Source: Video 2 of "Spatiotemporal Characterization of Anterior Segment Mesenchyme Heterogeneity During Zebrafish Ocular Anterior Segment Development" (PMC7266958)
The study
The authors examine periocular mesenchyme, a largely neural crest-derived population around the developing eye that contributes to the ocular anterior segment (cornea, iris, drainage structures). They image several transgenic zebrafish reporter lines, one per movie.

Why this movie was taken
It is the live recording for the Tg[foxd3:GFP] line, with no other treatment described beyond PTU (to prevent pigment) and tricaine (anaesthetic). GFP (green) labels neural crest-related cells; because GFP persists, it marks cells that have at some point expressed the reporter, not necessarily current expression. Single panel, one channel. Embryos were mounted laterally in agarose at 28°C and imaged by confocal microscopy with a 20x objective: 75 µm z-stacks, 3.5 µm steps, every 10 min for 24 h, rendered in 3D. The caption gives 24–48 hours post fertilization. No clock, scale bar or orientation label is visible in the first and last frames; the interval between movie frames is unsure.

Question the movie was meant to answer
Where are the GFP-positive cells in the anterior segment over time, and how do they move, if at all?

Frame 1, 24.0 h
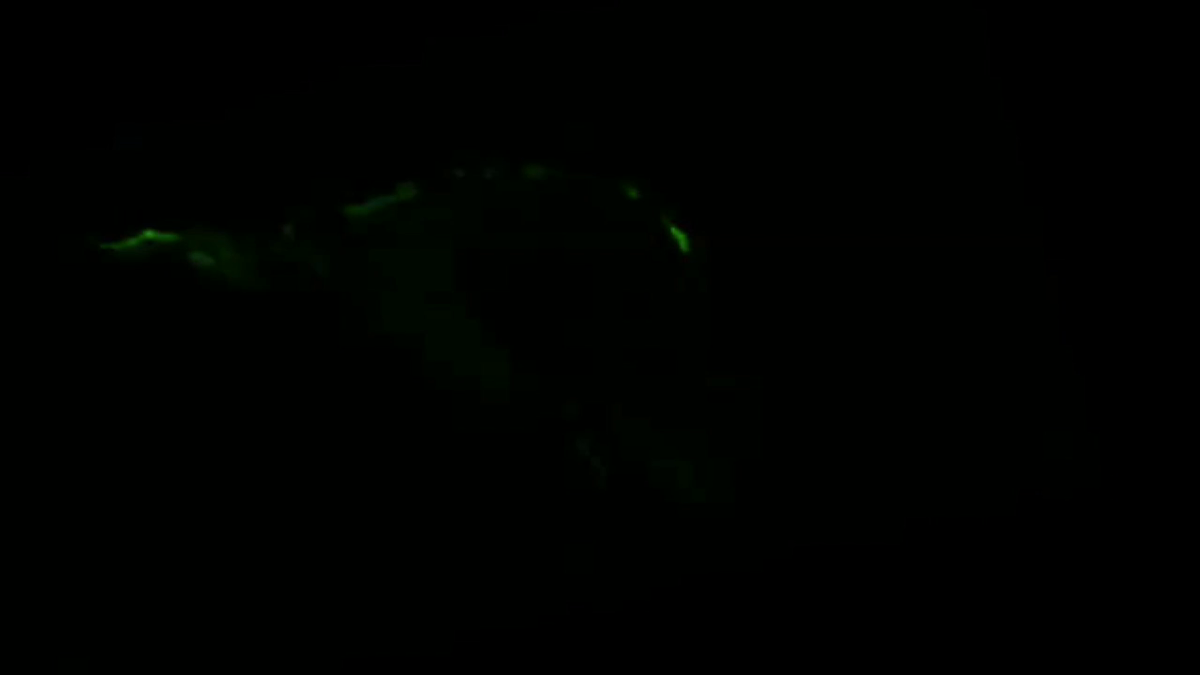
The periocular mesenchyme is a loose population of migratory cells, mostly cranial neural crest, that surrounds the optic cup. In zebrafish and other vertebrates, crest cells leave the dorsal neural tube, travel around the eye, and move over the cup's rim into the space between lens and surface ectoderm, where they help build the corneal stroma and endothelium, iris stroma and drainage tissue. Foxd3 is an early crest specifier that is generally switched off as cells migrate and differentiate, persisting mainly in some glial and pigment lineages. Because GFP outlasts the gene's activity, this reporter marks cells with a foxd3 history. The recording asks whether such cells reach the anterior segment and by what routes.

At 24 h, few cells are strongly labelled. They lie singly or in short runs along the edge of the eye, with a brighter cluster just beyond one end of this arc. Several are elongated along it, as expected of mesenchymal cells squeezed between optic cup and ectoderm, though one frame cannot show movement. A faint diffuse crescent inside the arc is probably the retina. It curves around a round unlabelled area that fits the lens, and it is interrupted opposite the arc by a gap that fits the choroid fissure and holds a few very faint elongated cells. The arc would then be dorsal, the side from which late crest cells are known to enter the zebrafish anterior eye (PMC7323998). No bright cell lies inside it, so colonisation has barely begun.

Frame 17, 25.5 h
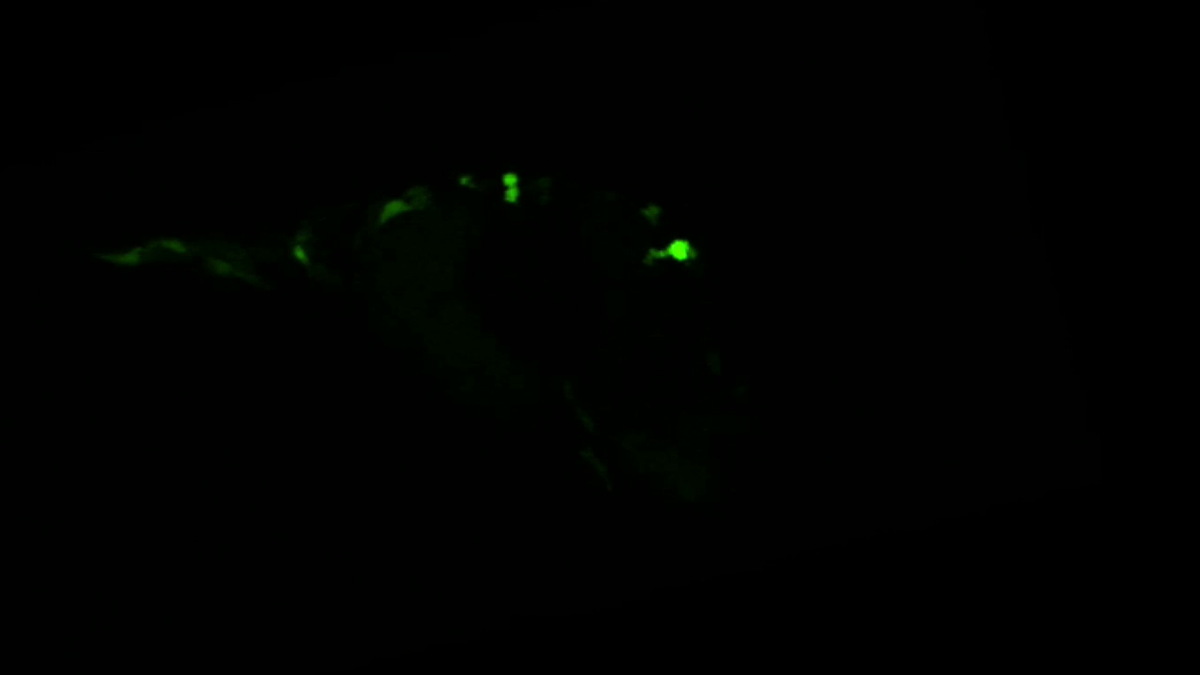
Foxd3-history cells around the eye are remodelling their shape more than travelling, and one now reaches inward. The bright cell on the rim farthest from the outer cluster lay stretched along the contour until about 24.3 h, shortened into a lobed mass by 25.0 h, and by 25.5 h has a rounded body with a blunt process pointing into the eye area. This is probably a mesenchymal cell releasing its alignment, through actomyosin contraction, and extending an actin-driven protrusion in a new direction. Its body has barely advanced, so this is exploration, not yet colonisation.

At the top of the arc, two rounded bodies now touch; they could be daughters of a division or neighbours that met. Their brightening may reflect GFP accumulating or rounding concentrating it. The outer cluster stays elongated and in place.

The diffuse optic cup signal is stable, and the faint cells in the presumed choroid fissure stay there, so early movement is confined to the labelled dorsal rim.

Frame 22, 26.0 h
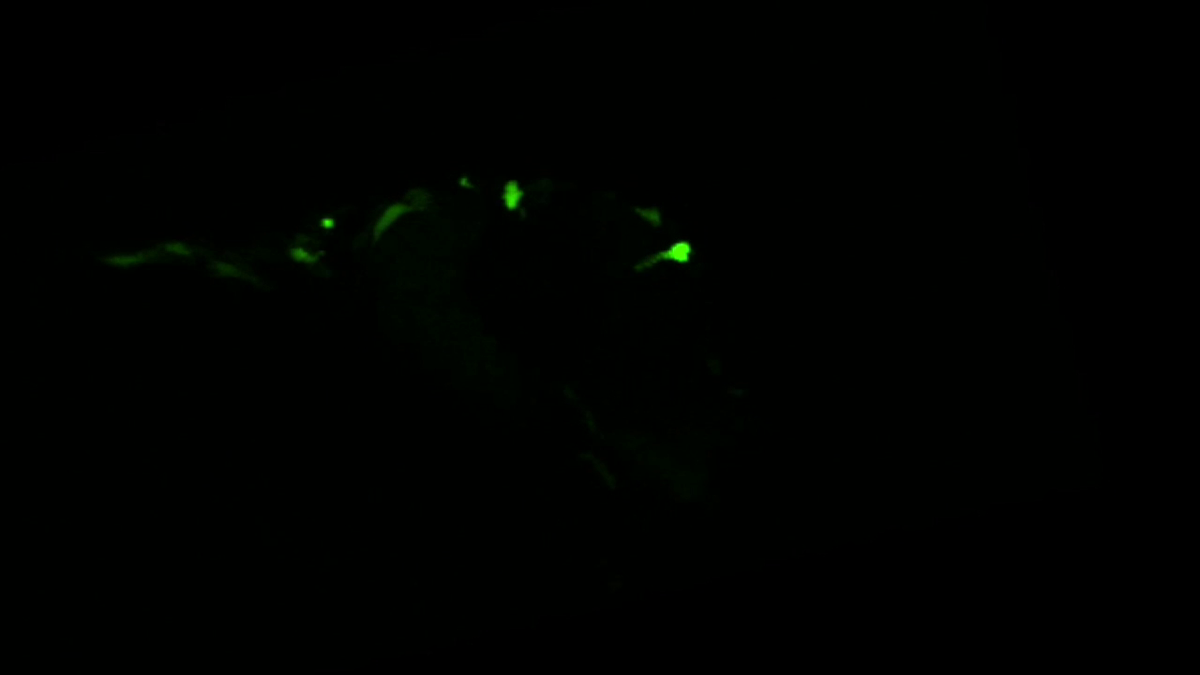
Foxd3-history cells along the rim are still probing rather than migrating, and the inward-reaching cell has lengthened its probe. Its process is now a thin, straight extension pointing into the eye area, while the small protrusions on the opposite side have been drawn in and the body has stayed put. This front-rear asymmetry suggests that the cell is polarised for the moment, probably with Rac-driven actin growth at the tip and Rho-driven contraction behind, but a single extension does not show commitment to enter. Its neighbour on the rim has also become more tapered, and the crescent-shaped cell at the other shoulder of the arc has stretched further along the contour, so both inward and rim-following behaviours coexist.

The paired bodies at the top have closed into one lobed mass; separating daughters would be expected to move apart, so this modestly favours contact or overlap.

Between the outer cluster and the arc, a compact, bright round body has appeared beside a cell that has turned its long axis toward the eye. It could be a rounded cell, a daughter, a cell newly in view or an apoptotic fragment.

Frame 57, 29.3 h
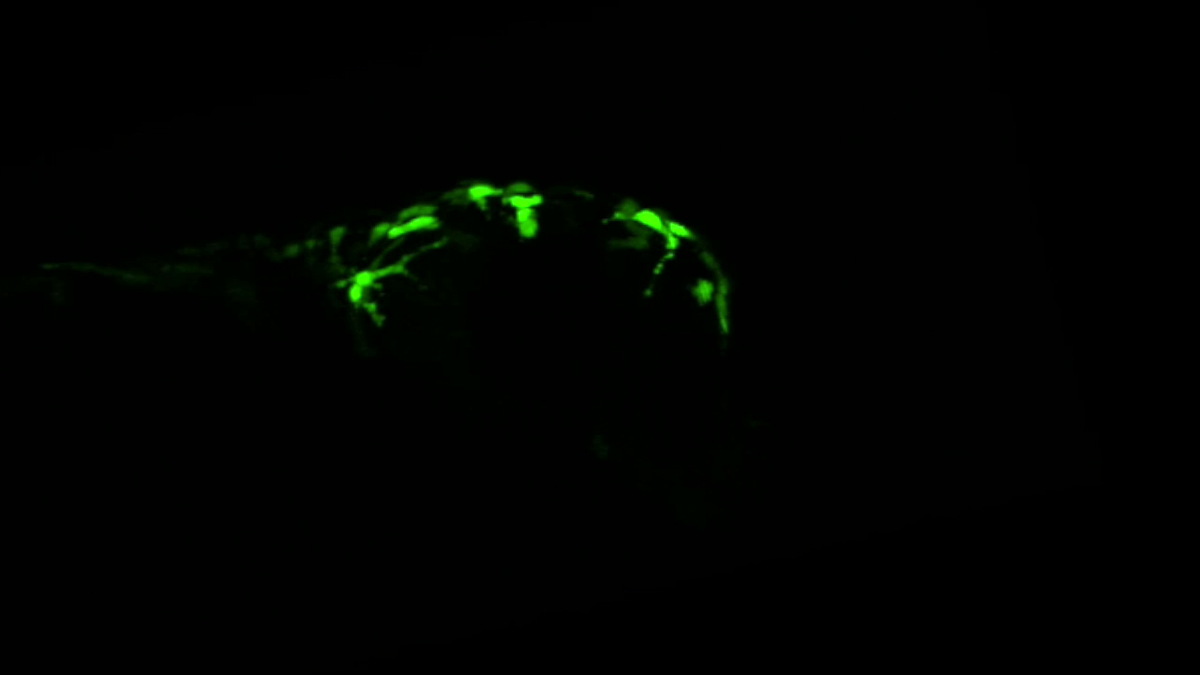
Foxd3-history cells have shifted from isolated probing to forming a discontinuous collar along the eye rim, with some branches extending into the eye area. Beside the outer cluster, the compact round body elongated by 26.5 h, then converged with its neighbour at the near shoulder of the arc. By 27.9 h this pair had branched, and by 29.3 h it carries long arms reaching inward, so the round body was a living cell, not an apoptotic fragment.

The inward process seen at 26.0 h had gone by 26.5 h, as its cell realigned with the rim. An adjacent cell then branched, and by 29.3 h it bears a thin, beaded inward extension. Such extend-and-retract cycles suggest cells testing substrate or neighbours, perhaps with contact repulsion shaping the branches. Beyond it, labelled cells stretched farther along the rim, so the far tip of the collar has advanced.

Along the top, labelled cells lengthened and joined into a near-continuous chain. Added cells could reflect arrival, division, GFP accumulation or entry into the imaged volume. Most cell bodies still hug the rim, so the central eye remains largely uncolonised.

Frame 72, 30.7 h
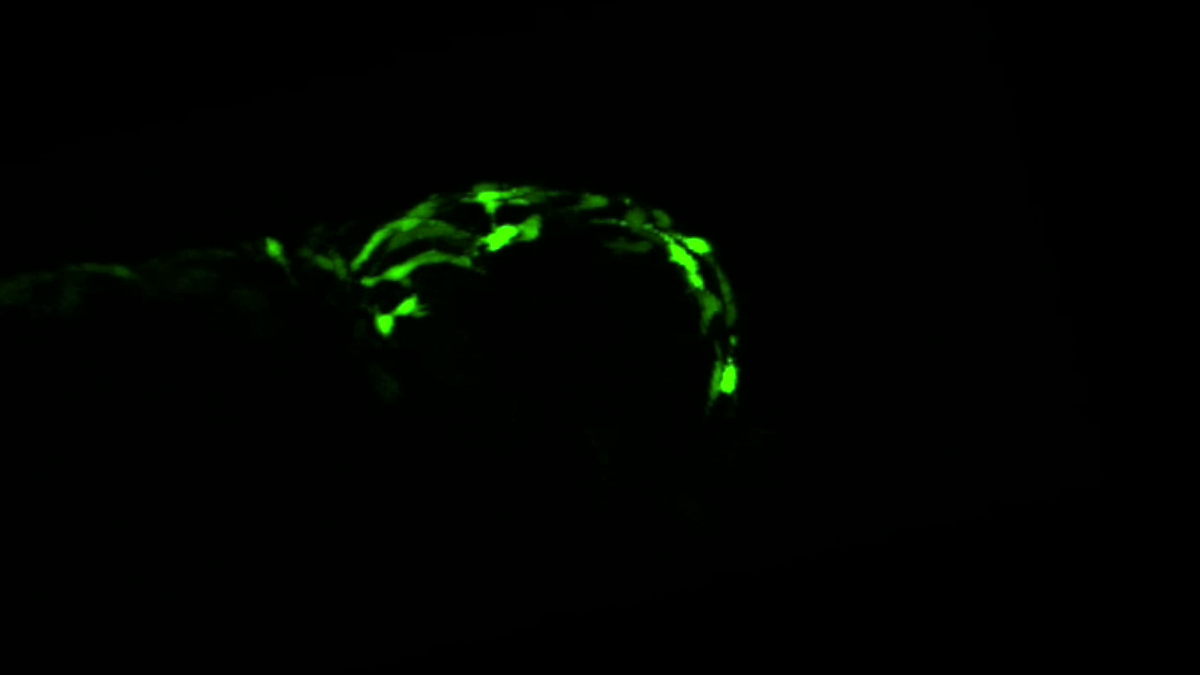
Foxd3-history cells have moved from probing to real displacement, mostly around the eye and only shallowly into it. On the far side, the leading rim cell rounded up and sent a beaded process ahead by 29.8 h. By 30.2 h its body had moved along that path by about a seventh of the eye's width, and then it paused. This extend-then-translocate sequence fits actin-driven protrusion followed by actomyosin pulling the body forward.

At the near shoulder, the branched pair has separated. One cell thickened along its longest arm into a curved band, suggesting that its cytoplasm flowed into an arm that had found support. The other moved inward and became two lobes joined by a thin neck, either one cell shifting into its process or two cells in contact. Below them, a much fainter cell advanced along the near rim, so the collar is lengthening on both flanks.

At the top, a bright mass left the rim and stretched toward that shoulder. The far cell's beaded inward branch retracted as its neighbours aligned with the rim, again showing that reaching inward does not ensure entry. The central eye remains empty of bright cells.

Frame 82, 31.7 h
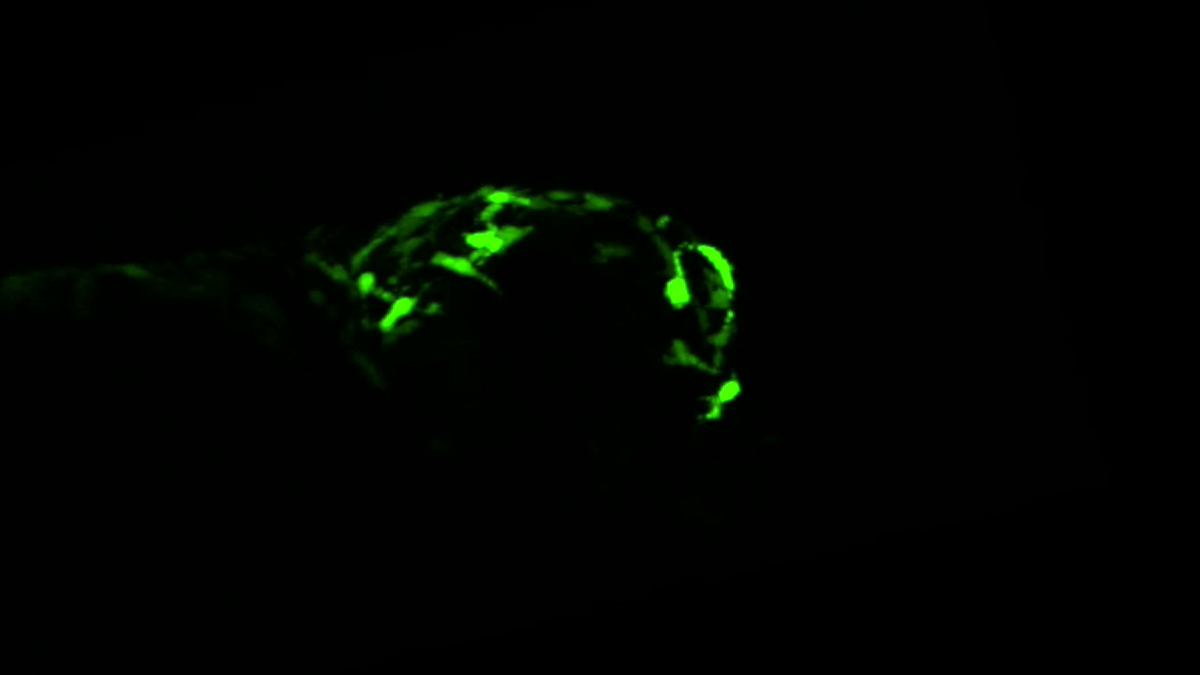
Foxd3-history cells are now moving their bodies off the rim into the eye area from both sides. The clearest case is on the far side: a rim-aligned cell shortened and sent a forked process inward by 31.2 h. By 31.7 h its rounded body sat where that process had ended, trailing a beaded thread back toward the rim. This fits the extend-then-translocate sequence, now directed inward, with the thread probably a stretched rear attachment. The rounding could also precede division. Farther along, a fainter cell left the leading rim cell's side and branched inward, still tethered to the rim by a thin strand, while the leader itself barely advanced.

At the near shoulder, the two-lobed body became a single elongated one, favouring one cell shifting into its process. The curved band cell concentrated its body farther inward as its rear arm withdrew. The top mass briefly separated, so it contains at least two cells. Neighbours still line the rim, and the eye's centre remains empty of bright cells.

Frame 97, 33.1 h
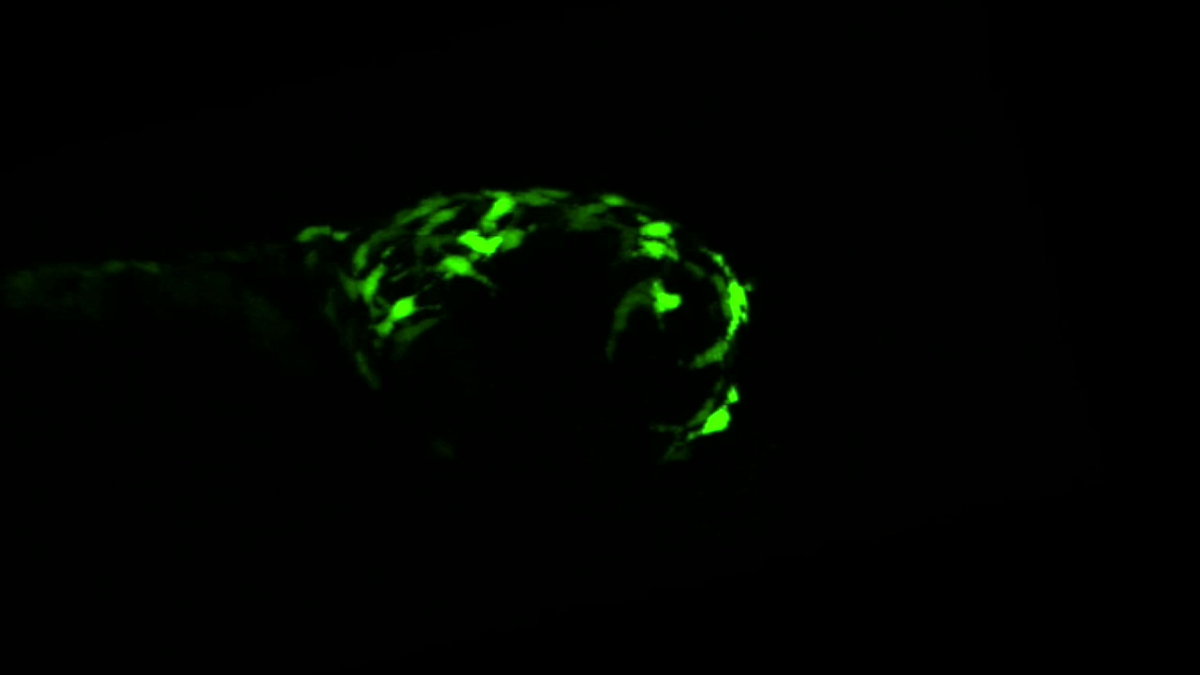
Foxd3-history cells entering from the far side are going separate ways: some settle inside the rim while others return to it. The rounded cell that had moved inward was replaced by 32.2 h by two adjoining bright bodies. By 33.1 h one remains inside with short blunt protrusions, while the other has drawn out toward the rim and now lies against a brightened rim cell. This favours the earlier guess that rounding preceded division, with daughters perhaps separating by contact repulsion, although a second cell arriving along the thread is possible.

A fainter cell beside the inner one spread, then stretched into a long curved band, the deepest reach on this side. Its curve may follow the lens edge. The tethered, branching cell lost its strand and probably fell back to the rim, while the leader advanced along the rim with a fainter companion ahead.

At the near shoulder, cells extended and withdrew fine arms with little net movement. The central eye remains empty of bright cells.

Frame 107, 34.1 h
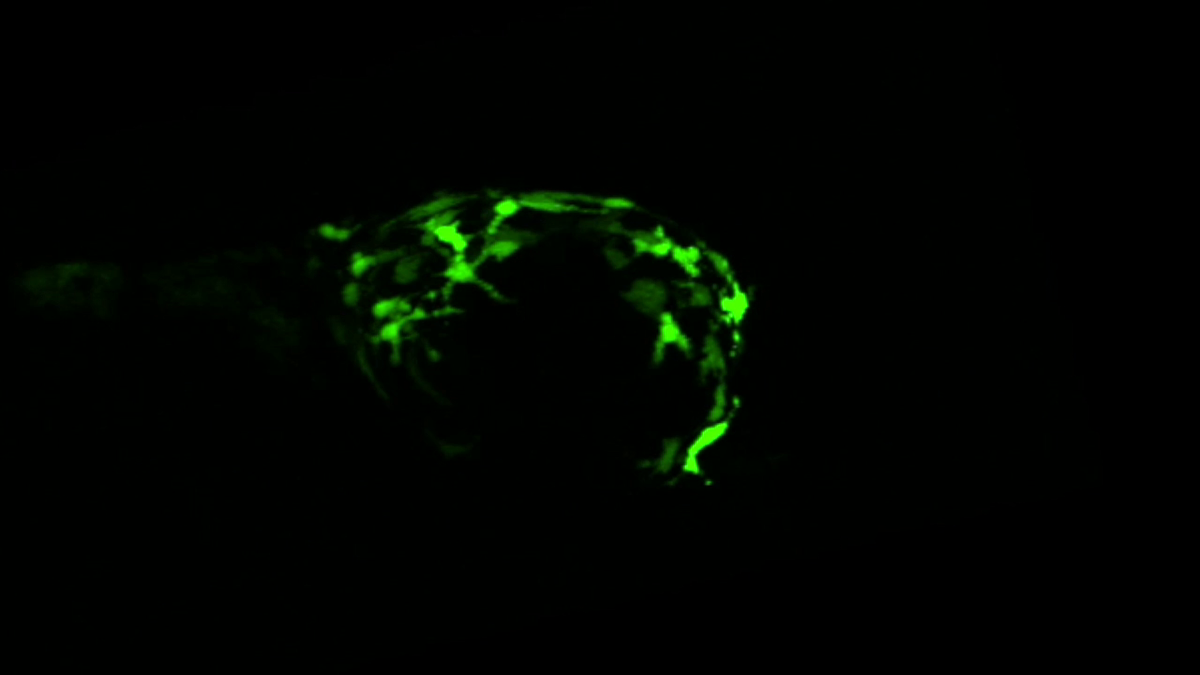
Foxd3-history cells on the far side keep exchanging contacts and spreading along the eye margin without pushing toward its centre. The faint inner cell had withdrawn its long curved band by 33.5 h and overlapped the bright inner cell, while a thin strand linked this pair to the rim. By 34.1 h the faint cell is compact and polygonal, and the bright cell has moved away from it, its forked processes leading in the same direction. Separation after overlap fits contact repulsion, though one pair cannot prove it. The bright cell had therefore not settled, as I suggested, and the band was a temporary reach.

The leader had barely moved at 33.5 h, then stretched and advanced along the rim, with fainter cells nearly closing the gap behind it. The bright rim cell upstream contracted, leaving beads that are probably retraction-fibre remnants.

At the near shoulder, fine arms now join several bodies into a star-shaped network, perhaps probing neighbours. Farther down that side, a faint cell lines the rim, and a crescent-shaped one, whose approach was not seen, lies near the presumed fissure. The central eye remains empty of bright cells.

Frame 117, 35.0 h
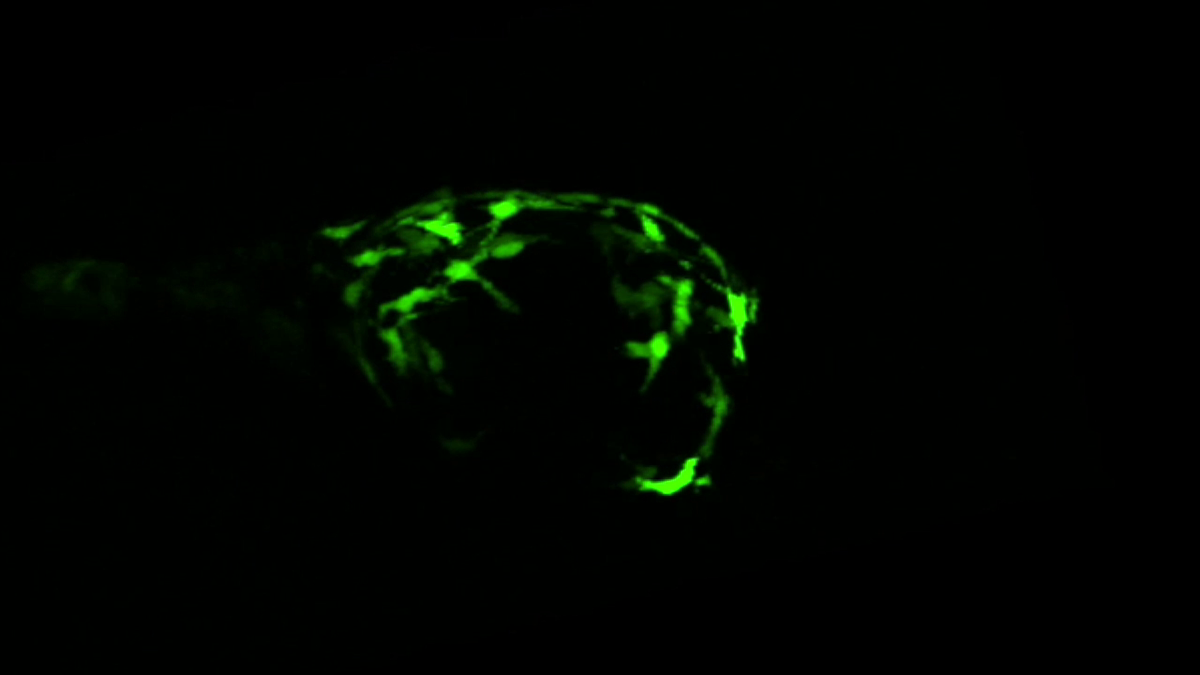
Foxd3-history cells are extending the collar around the eye while another cell leaves the rim, so rim-following and inward entry run in parallel. The leader turns toward the side opposite the original arc. By 34.5 h its broad front and body had moved ahead while a thin tail still held its old position, and by 35.0 h the tail had been drawn in and the whole cell lay curved along the margin. This separates protrusion from rear release, which probably needs actomyosin contraction and adhesion turnover. The faint companion stretched ahead, then became hard to distinguish beside the leader.

Higher on the far side, a cell from the rim cluster sent a fine beaded process inward by 34.5 h, and by 35.0 h a bright elongated body occupied that path, probably the same cell translocating. The inner cell it approaches merged its fork into one process, then rounded and forked again, one arm now pointing centrally.

At the near shoulder, clustered bodies fused in outline, then separated into elongated cells. The central eye remains empty of bright cells.

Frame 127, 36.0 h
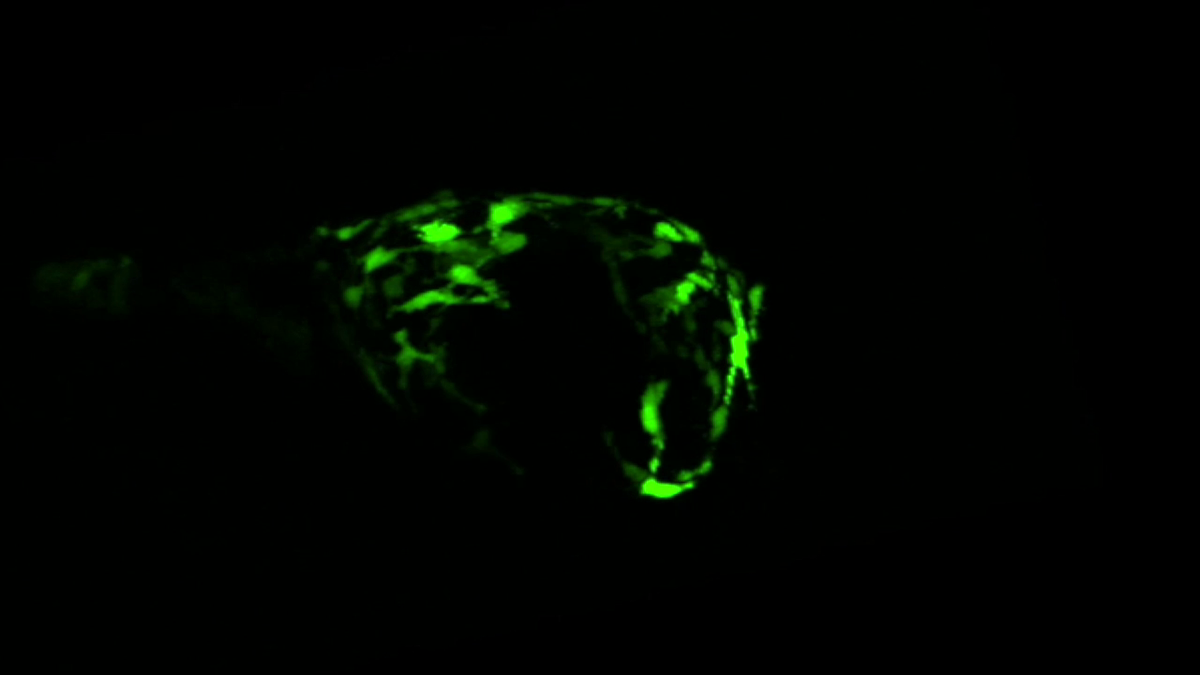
Foxd3-history cells on the far side choose between competing protrusions, and the choice keeps them near the eye margin. The forked inner cell lengthened its arm toward the leader by 35.5 h. By 36.0 h its body lay along that path, its centrally pointing arm was gone, and a beaded thread joined it to the leader. One front probably outcompeted the other for actin assembly before contraction advanced the body, a fast step after a slow extension.

The cell following it sent out a fine process at 35.5 h, then withdrew it and contracted back toward the rim, so its inward entry was again reversible. The bright rim cell slid along the margin behind two beaded processes that nearly reach its fainter neighbour. The leader stayed put, extending thin arms both ways, so the collar is being linked up by contacts as well as travel.

At the near shoulder, one cell became star-shaped, and a faint branched cell lies farther along that margin. The central eye remains empty of bright cells.

